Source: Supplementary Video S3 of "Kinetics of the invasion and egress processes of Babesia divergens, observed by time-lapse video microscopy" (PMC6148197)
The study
The authors film live Babesia divergens (Bd Rouen 1986 strain), an apicomplexan parasite that multiplies inside red blood cells, in asynchronous cultures in human A+ erythrocytes, to describe how parasites enter and leave their host cells.

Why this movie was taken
It is an example of an erythrocyte carrying a paired pyriform, the stage made of two attached pear-shaped sister cells, filmed to study egress. No drug or genetic treatment is used. Red is PKH26, a lipid dye labelling the erythrocyte plasma membrane; green is MitoTracker Green, labelling parasite mitochondria; grey is bright field. It is a single merged panel, from a confocal microscope with a 63x oil objective, at 37 °C and 5% CO2. One frame was taken every 0.753 s; the printed clock runs from 0 to 73.794 s. There is no scale bar; non-infected erythrocytes average about 8.2 µm across.

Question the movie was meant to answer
What do the two sister parasites and the membrane and shape of their host erythrocyte do over time, and where does each parasite end up?

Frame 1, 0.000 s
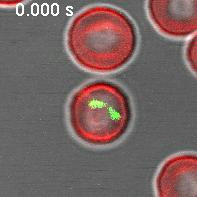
A human erythrocyte holds two sister Babesia divergens parasites, the attached pear-shaped cells that form when one parasite divides by budding. Known work shows that Babesia soon loses the vacuole it enters in, so the sisters lie directly in the red cell cytoplasm, and only the host's plasma membrane and its spectrin skeleton hold them in. To spread, they must breach that barrier and reach new erythrocytes. In B. divergens, egress depends on cGMP- and calcium-dependent kinases, secreted proteases and actin-driven motility [PMC12872469]. The movie asks how the sisters and the host membrane behave during this step.

At the start the host is still closed: PKH26 forms an unbroken ring around it, and both parasites are inside. MitoTracker Green marks two elongated mitochondrial patches, one per sister, set at an angle and almost meeting, as expected for a pair still joined at one end; the parasite outlines themselves are hard to make out. The host is about a tenth narrower than its uninfected neighbour, though no rounder in outline, and it lacks the clear pale centre that neighbours show. Its interior carries about as much PKH26 signal as the neighbour's, from membrane lying close above and below the section, so it is probably still a flattened cell rather than one swollen into a sphere. Nothing yet shows egress under way.

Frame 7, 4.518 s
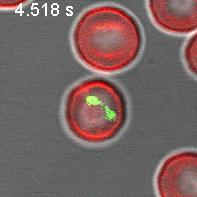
The sisters remain paired inside a closed erythrocyte, and egress has not started. Their two mitochondrial patches swing between a more bent and a straighter arrangement within a second or two, without steady progress toward the host membrane. This suggests that the joined parasites flex or tilt slightly in the host cytoplasm, though small changes in focus could add to it.

Sparse MitoTracker Green signal now bridges the gap between the patches more clearly. This fits mitochondria reaching toward the joined ends of the sisters, or possibly a mitochondrion not yet fully divided; in related apicomplexans, mitochondrial partitioning is a late step of budding. The signal is too grainy to choose between these.

PKH26 still outlines the host without a visible gap, and its rounded shape persists with no sudden swelling or collapse. The host shifts slightly relative to its uninfected neighbour, which also drifts, so this is probably passive movement in the medium.

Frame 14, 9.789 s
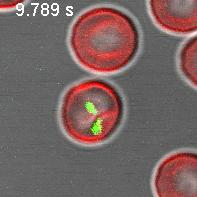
The paired sisters make their first abrupt move, and the host membrane deforms with them. For over 4 s the pair only flexed, settling into a bent arrangement. Then, within a single 0.753 s step, both mitochondrial patches swing to a new orientation and one sister's mitochondrion shifts well along the host's edge. The patches still nearly meet, so the sisters are probably still joined and pivoted together.

In that same step, a PKH26-rich band appears from the host's edge to the point where the patches approach each other, and the nearby margin looks flatter. The host membrane has probably folded or buckled inward there. Parasite motility, perhaps driven by actin and myosin, could be pulling or pushing on the membrane skeleton; a sudden tilt of the whole host could also bring a fold into view. The neighbouring erythrocyte shows no matching jump, which argues against a general focus shift. PKH26 still encloses both parasites without a clear gap, so this looks like deformation before egress, not rupture.

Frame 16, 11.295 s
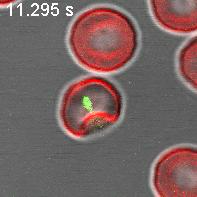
The host membrane is folding inward between the sisters, leaving one sister inside the erythrocyte and the other probably on its way out. Over two 0.753 s steps, the faint PKH26 band becomes a sharp, bright arc bowed into the cell, supporting the earlier reading of a fold. A weaker PKH26 film still covers the outer sister at first, then mostly disappears from that margin in this optical section, so she now sits in an open-looking notch.

Her MitoTracker Green signal drops to sparse speckle in the first step, too fast for dye loss to be likely; she has probably moved out of the focal plane. The inner sister's mitochondrion stays bright and still points at the arc, so the two may remain joined across it.

The change is not confined to the fold. Well away from it, the PKH26 signal inside the outline has fallen to about half its level before the fold appeared, while the neighbour's holds, so the host's upper and lower membranes are probably leaving the section as the whole cell thickens. Its bright-field halo is still nearly full strength, so little haemoglobin has left. Parasite force on the membrane skeleton could explain the fold, but a tilted host with a deep dent, its membrane still intact, remains possible.

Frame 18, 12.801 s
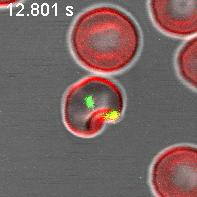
The outer sister shifts sideways to one lip of the notch, and the host membrane folds around her. Her MitoTracker Green signal returns in a first step and is bright by the second, supporting the idea that she had only left the focal plane. It now overlaps PKH26, so host membrane lies against her or wraps her, within what optical resolution can separate. She may be dragging a membrane sleeve outward, or be outside already and pressed against the lip.

In the second step the erythrocyte becomes kidney-shaped, with the bright-field edge now following the notch and the opposite lip curling toward her. The dent therefore probably opens to the medium. In the same step the host's bright-field halo loses about a quarter of its strength while its neighbour's does not, and the PKH26 signal inside the outline keeps falling. Haemoglobin has probably begun to leak. In induced egress of this species the red cell likewise rounds up after a parasite deforms it, probably because its membrane has become permeable [PMC12872469].

The inner sister stays inside, her mitochondrion still pointing toward the fold, so a link between the sisters remains possible. The host has not collapsed, and complete exit is not yet shown.

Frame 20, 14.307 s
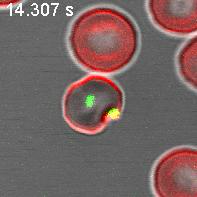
The host membrane springs back while the outer sister stays lodged at the lip of the notch. In the first 0.753 s step the deep PKH26 fold shortens sharply, and by the second only a small, intensely labelled pocket remains beside her, with the erythrocyte nearly round again. Elastic recoil of the spectrin skeleton, once the parasite's pull or push eases, could do this. So could rounding up of a host whose membrane has become permeable.

The second cause is gaining support, because the host is losing contrast without collapsing: its bright-field halo is down to about 60% of its starting strength, and the PKH26 signal once seen across its interior is almost gone, while the neighbour keeps both. The cell is probably thickening toward a sphere and leaking haemoglobin before the outer sister is clearly free.

The outer sister's mitochondrion changes from an elongated to a compact patch, so she has probably turned more end-on or contracted. It still overlaps PKH26, so she may be held in a membrane pocket or attached to the outer surface; this section cannot show whether she has fully crossed.

The inner sister stays central and barely moves as the fold withdraws. Her mitochondrion no longer points at it, which weakens the case for a tight link between the sisters without proving separation.

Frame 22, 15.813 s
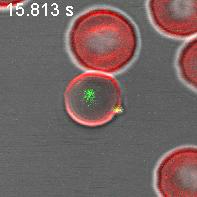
The host erythrocyte finishes rounding up and leaves the outer sister on its surface. In the first 0.753 s step the membrane pocket shrinks to a small PKH26-rich lip beside her. By the second it is gone, the erythrocyte is smoothly round, and her mitochondrial signal straddles the rim and reaches just beyond it, next to a dark bright-field shadow that may be part of her body. She is now probably mostly or wholly outside but still attached, perhaps by a membrane tether or her trailing end. Overlapping PKH26 could be host membrane around her or simply the rim beneath her.

The PKH26 ring shows no resolvable gap, yet the host's halo falls further, to about 40% of its starting strength, with the neighbour unchanged. A continuous lipid ring therefore does not mean a sealed membrane: haemoglobin is probably escaping through pores or a breach too small, or too far from this section, to resolve.

The inner sister remains inside, well separated from her twin. Both mitochondrial signals thin to speckle together as the host rounds and shifts toward its neighbour, so the parasites have probably moved out of the focal plane rather than lost mitochondrial activity.

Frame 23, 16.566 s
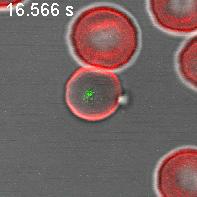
The outer sister now sits outside the erythrocyte but still against its surface, so one of the pair has very probably finished egress. Within one 0.753 s step, a compact, refractile body about 1 µm wide appears beyond the host's rim where her mitochondrion had straddled it. It carries almost no PKH26, which argues against a thick sleeve of host membrane around her, though a thin film or tether could go undetected. Her MitoTracker Green signal disappears here, probably because she has turned or moved out of the confocal plane. She also lies slightly further along the rim, so she may have slid or the host rotated.

PKH26 closes behind her without a resolvable gap, and the inner sister remains inside, her mitochondrial signal smaller. The host's diameter stays within a few per cent of its starting value, but only about a fifth of its bright-field halo is left while its neighbour's is unchanged. That rules out a general focus shift and points to haemoglobin loss through a membrane that still looks intact.

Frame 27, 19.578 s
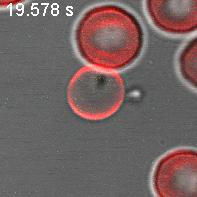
The outer sister pulls clear of the host's rim but does not leave, which confirms she is outside. A narrow gap opens in the first 0.753 s step, and her refractile body now looks pear-shaped, its tapered end toward the erythrocyte. She swings along the rim and back within the next two steps, staying within about 1–2 µm. This pivoting suggests a thin tether or an attached tip, too fine for PKH26 to show; free jiggling nearby is also possible.

The inner sister now shows as a dark, defocused body with fading MitoTracker Green speckle. She stays fairly central, then shifts about 1.5 µm toward the contact with the neighbouring erythrocyte in the last step.

The host, now nearly circular, keeps a closed PKH26 ring about 7 µm across, but its interior matches the medium and only about a tenth of its bright-field halo remains. It has very probably lost its haemoglobin and become a ghost, some 7 s after the halo began to fade. In other work on this species, too, the permeabilised red cell keeps an intact skeleton, unlike the fracturing host of Plasmodium [PMC12872469].

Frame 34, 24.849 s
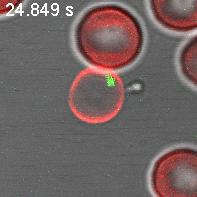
The inner sister has reached the host membrane but has not crossed it. In the first 0.753 s step she moves to the ghost's rim, where it touches the neighbouring erythrocyte, and her MitoTracker Green signal returns brightly, so its earlier fading was loss of focus. For the next 4 s she stays within about 1 µm of that rim, her signal flickering as she probably tilts through the section. In the last step she shifts slightly inward and toward the outer sister. She could be probing for an exit or adhering to the membrane, but passive jiggling in a thinned interior would look similar.

Her body now often appears refractile like her twin's, although both were hard to see at the start. This supports haemoglobin loss, while PKH26 still closes the ring and the ghost keeps its size.

The outer sister pivots with her tapered end mostly toward the ghost, within about 1 µm. That persistence favours a fine tether or tip attachment over free drift.

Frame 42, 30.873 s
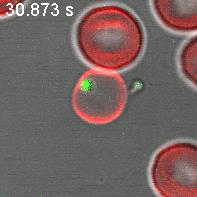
The inner sister is now roaming inside the ghost rather than pressing at one exit point. Over about 4 s she slides along the host membrane until she lies opposite her twin, probably near the earlier exit site, yet does not leave. She then crosses roughly 3 µm in 1.5 s as a dark, defocused body and reaches the far side with a bright, compact mitochondrial signal. Diffusion would seldom carry a micron-sized cell that far so quickly, so active motility is likely, perhaps gliding along the upper or lower membrane; flow or host rotation could contribute. Such free travel fits an interior emptied of haemoglobin and rules out a short link to her twin.

The outer sister's MitoTracker Green signal returns intermittently, confirming that the refractile body is the parasite. Her tapered end still faces the ghost within about 1 µm, consistent with a tether. The PKH26 ring remains closed, with slight flattening that may reflect a softer, less filled cell.

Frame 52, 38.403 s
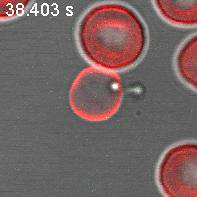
The inner sister makes a directed sweep through the ghost and ends beside the membrane facing her twin, still inside. She passes the contact with the neighbouring erythrocyte, cuts across the interior as a blurred body, and reaches the opposite rim by 36.1 s, covering about 5–6 µm at roughly 1 µm/s. This steady direction strengthens the case for active motility; such speeds occur in gliding apicomplexans, though flow inside the ghost could help. She then stays within about 1 µm of that rim. She may be probing for an exit or adhering, but PKH26 shows no dent or gap there. Her MitoTracker Green signal fades while her body stays refractile, so she has probably left the confocal plane.

The outer sister's mitochondrion is bright through most of this, so its earlier loss was not loss of activity. She swings toward the neighbouring erythrocyte and back without invading it, then lies with a thin tapered end almost reaching the ghost. This further supports a tether or tip attachment, whose composition remains unknown.

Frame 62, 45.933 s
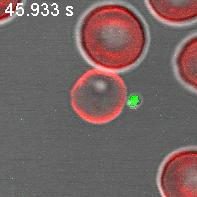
The inner sister gives up her position opposite her twin and resumes patrolling the host membrane, still without exiting. She stays at that rim for over 2 s while PKH26 remains closed there, then travels about 3 µm along the membrane, past the contact with the neighbouring erythrocyte, at under 1 µm/s. Her mitochondrion leads and a thin refractile streak trails, an orientation that favours gliding over passive jiggling. If the tapered ends that once joined the pair are posterior, as budding suggests, she is probably moving apical end first. She reaches the far side, where her signal overlaps PKH26, then moves back inward and out of focus. Reaching the membrane is evidently not enough for escape.

The outer sister keeps her tapered end toward the ghost, but that end shifts about 1.5–2 µm along its rim. The link may slide in the fluid membrane, or the ghost may rotate; this weakens the case for a fixed anchor. The ghost rounds up slightly, showing that its membrane skeleton still holds shape.

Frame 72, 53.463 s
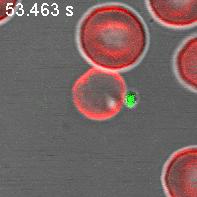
The inner sister stays trapped in the ghost and keeps moving, ending near the membrane beside her twin. She drifts from near the neighbouring erythrocyte toward the outer sister's side, turns back to the ghost's centre by 51.2 s, then covers about 2 µm in 2.3 s to the rim. Her speed is still near 1 µm/s, but the reversal makes this look more like searching than a directed run to an exit. Her body stays refractile without MitoTracker Green signal, so she is probably above or below the confocal plane, perhaps gliding along the ghost's upper or lower membrane.

The outer sister's thin tapered end points at the ghost across a gap of roughly 1 µm at 47.4 s; by 52 s she lies against the rim. This return fits a tether or renewed adhesion, though passive drift could add to it.

PKH26 still closes the ring, but it thickens and bows slightly inward on the side away from her, and the outline becomes more angular. The ghost membrane may be starting to wrinkle as it loses tension; a small tilt could look similar.

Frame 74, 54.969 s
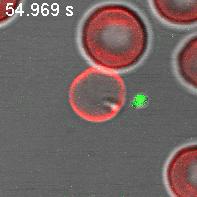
The inner sister presses up to the ghost membrane on the side facing her twin, but she is still inside. In the last 0.753 s step her refractile spot reaches the rim and overlaps PKH26, while a thinner streak trails back into the interior. That end-on posture fits a pear-shaped parasite meeting the membrane broad, probably apical, end first. She may be engaging or probing it, but the ring shows no clear bulge or gap there, and earlier contacts led nowhere.

The outer sister leaves the rim again, moving about 1.2 µm over the two steps. She then turns so that her tapered end points back toward the stretch of ghost membrane where her twin sits, across a gap of just under 1 µm. This again suits a fine tether, though none is visible.

The ghost's inward bow disappears and its outline rounds up, so my suggestion of wrinkling from lost tension looks weak; the neighbours' changed appearance suggests that focus contributed.

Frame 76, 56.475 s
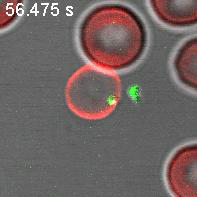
The inner sister holds her place against the ghost membrane instead of resuming her patrol, but she does not cross it. Her trailing streak shortens into a compact refractile spot at the rim, and by the second 0.753 s step her MitoTracker Green signal returns just behind it, partly overlapping PKH26. She has probably turned more end-on and then tilted back into the confocal plane. Adhesion or probing with her leading end would fit this. The ring shows no bulge, and although its PKH26 looks weaker beside her and just along the rim toward the neighbouring erythrocyte, uneven focus could explain that as easily as a thinned membrane.

The outer sister turns sharply while staying about 1 µm from the ghost. Her tapered end swings away from it, to lie roughly along the rim, and the bulk of her mitochondrion now faces the ghost. This weakens my repeated inference of a tether at her tapered tip: a slack link remains possible, but so does free tumbling nearby.

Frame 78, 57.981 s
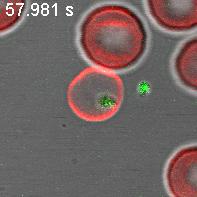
The inner sister seems to lift off the ghost membrane at her trailing end while her leading end stays in contact. In the first 0.753 s step her MitoTracker Green signal fills out against the rim. In the second it dims and stretches inward, and her body turns into a dark, defocused shape whose centre lies about 1 µm further in. One end still overlaps PKH26 at nearly the same spot, so she is probably pivoting about a contact there. Apical adhesion would fit, but so would a chance touch before she swims off again. PKH26 beside her is now continuous and evenly bright, making uneven focus likelier than membrane thinning as the cause of its earlier weakness.

The outer sister rounds to a compact, end-on mitochondrial signal, then moves about 1.5 µm away in one step, opening a gap of nearly 2 µm, among the widest so far. This further weakens the case for a short tether and suggests that she is coming free, though a longer, slack link cannot be excluded.

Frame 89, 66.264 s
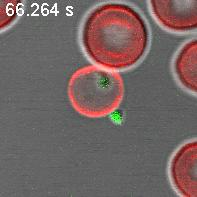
The outer sister returns to the ghost and travels along its outside, so her move away did not yet become a departure. Within 1.5 s she closes the nearly 2 µm gap and meets the membrane with her broad end, her thin tail pointing away. That posture favours contact through her broad, probably apical, end over a tether at her tail. She then shifts about 3.5 µm around the rim, away from the neighbouring erythrocyte, at roughly 0.5 µm/s, briefly lifting off at 63.3 s. Gliding with weak adhesion could explain this, but over the movie so far her steps show little directional persistence, so passive drift or a slack link remains possible. PKH26 shows no lasting dent beneath her, so nothing suggests re-entry.

The inner sister abandons her contact near the earlier exit side, so it was transient. She crosses the ghost's interior as a dark, defocused body, reaches the membrane shared with the neighbouring erythrocyte by 63.3 s, and drifts along it without entering that cell. The closed, round ghost still confines her, now on a different side from her twin.

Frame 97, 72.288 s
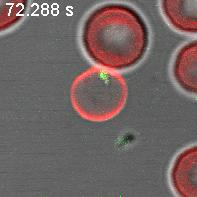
The outer sister breaks her contact with the ghost and moves away, the clearest sign so far that she is coming free. She lifts off about 1 µm in the first 0.753 s and opens a gap of roughly 2.5–3 µm by 70 s, the widest yet, which then holds. Her tapered end no longer points consistently at the ghost, which further weakens a short tether; a long, slack one remains possible. Drift, or gliding on the coverslip, could carry her. Her MitoTracker Green signal fades as her body turns dark, so she has probably left the confocal plane. She has entered no new erythrocyte.

The inner sister remains confined near the membrane touching the neighbouring erythrocyte. She backs inward about 1 µm at 70.0 s, then returns with her mitochondrion against PKH26 and a thin refractile streak trailing inward. This repeats her earlier end-on posture, as expected for apical probing or adhesion, but no gap opens and the neighbour shows no invasion. The ghost stays closed and nearly round.

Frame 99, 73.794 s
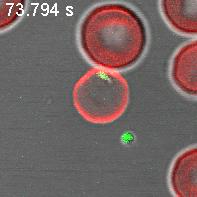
The movie ends with the sisters split: one free in the medium but still nearby, the other confined in the ghost. The outer sister's MitoTracker Green signal returns brightly in the first 0.753 s step, confirming that she had only left the confocal plane and that her mitochondrion still retains the dye. Her gap from the ghost widens to about 3 µm, then narrows to roughly 2 µm as she rounds to a compact, probably end-on shape. She is clear of the membrane, but her lingering leaves a long, slack link possible, as well as slow drift.

The inner sister holds her place where the ghost meets the neighbouring erythrocyte. Her mitochondrial signal dims and spreads along the membrane, so she has probably tilted while probing or adhering.

PKH26 still closes the ring, and the membrane flanking that contact straightens slightly, perhaps from adhesion to the neighbour. One sister's exit has therefore left the host apparently emptied of haemoglobin but not collapsed; neither parasite is seen invading a new cell.

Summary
Two Babesia divergens sisters, each marked by its mitochondrion, share an erythrocyte and must cross its membrane and spectrin skeleton to spread. Until about 9 s the pair only flexes inside a closed, probably still flattened host. At 9.8 s the pair pivots and the membrane buckles; by 11.3–12.8 s a deep fold separates the sisters and the host is kidney-shaped. Parasite force on the membrane is the likeliest cause. PKH26 signal across the host's interior falls from 9.8 s, so the cell probably thickens toward a sphere. Its bright-field halo, steady until about 12 s, drops to about 60% at 14.3 s, a fifth at 16.6 s and a tenth at 19.6 s, while the neighbour's is unchanged. The host has very probably become a haemoglobin-depleted ghost, and began leaking before the first sister was clearly out. The fold recoils from 13.6 s, and by 16.6 s one sister sits outside a closed PKH26 ring of nearly unchanged diameter. The inner sister then roams this ghost at up to about 1 µm/s over several seconds, repeatedly touching the membrane without crossing. The outer sister lingers within about 3 µm. Neither is seen invading another erythrocyte.

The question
The movie answers this partly. Where each parasite ends up within 74 s is clear: one sister leaves between about 11 and 16.6 s and ends free in the medium about 2 µm from the host, while the other is still inside at 73.8 s, against the membrane touching the neighbouring erythrocyte. The host's shape change is also clear: closed and smooth in outline at 0 s, deeply indented at 11.3–12.8 s, recoiling at 13.6–15.8 s, then nearly round to the end. How the membrane was breached is not shown. No pore is resolved, haemoglobin loss is inferred from contrast, and one optical section cannot exclude a tether, a thin membrane film or a small hole. Whether the inner sister later escapes is unknown.

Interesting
First, the ghost holds its shape and still confines a moving parasite, so emptying the host does not suffice for egress. This agrees with other work on B. divergens, in which parasites with blocked actin permeabilise the red cell but stay inside it, and its skeleton remains intact [PMC12872469]. Confinement is clear; that each sister needs her own local breach is a moderate guess. Volumetric imaging with a fluorescent dextran in the medium would show when the membrane leaks and whether it reseals.

Second, the inner sister travels several micrometres inside the ghost, sometimes with a trailing streak. Her successive steps tend to point the same way, more than confined diffusion predicts, whereas her twin's do not. Calcium entering the leaky host may have switched on her motility, since extracellular calcium does so after experimental lysis [PMC12872469]. I am moderately confident of active motility, less so of gliding, since flow and focus shifts contribute. Cytochalasin D added after the first exit, with three-dimensional tracking, would test it.

Third, the outer sister stays near the ghost for almost a minute and touches it again at about 60–66 s without entering. Her mean speed is only about 0.7 µm/s with no directional persistence, as passive jiggling would give, whereas an exited sister in another movie of this study moves away at about 3 µm/s. From about 22 to 31 s she pivots at a nearly constant distance with her tapered end mostly inward, which suggests a tether then; later evidence for a link is weak. Confidence is low to moderate. Gentle flow would distinguish tethering from drift, and a brighter membrane label or electron microscopy could reveal a link.

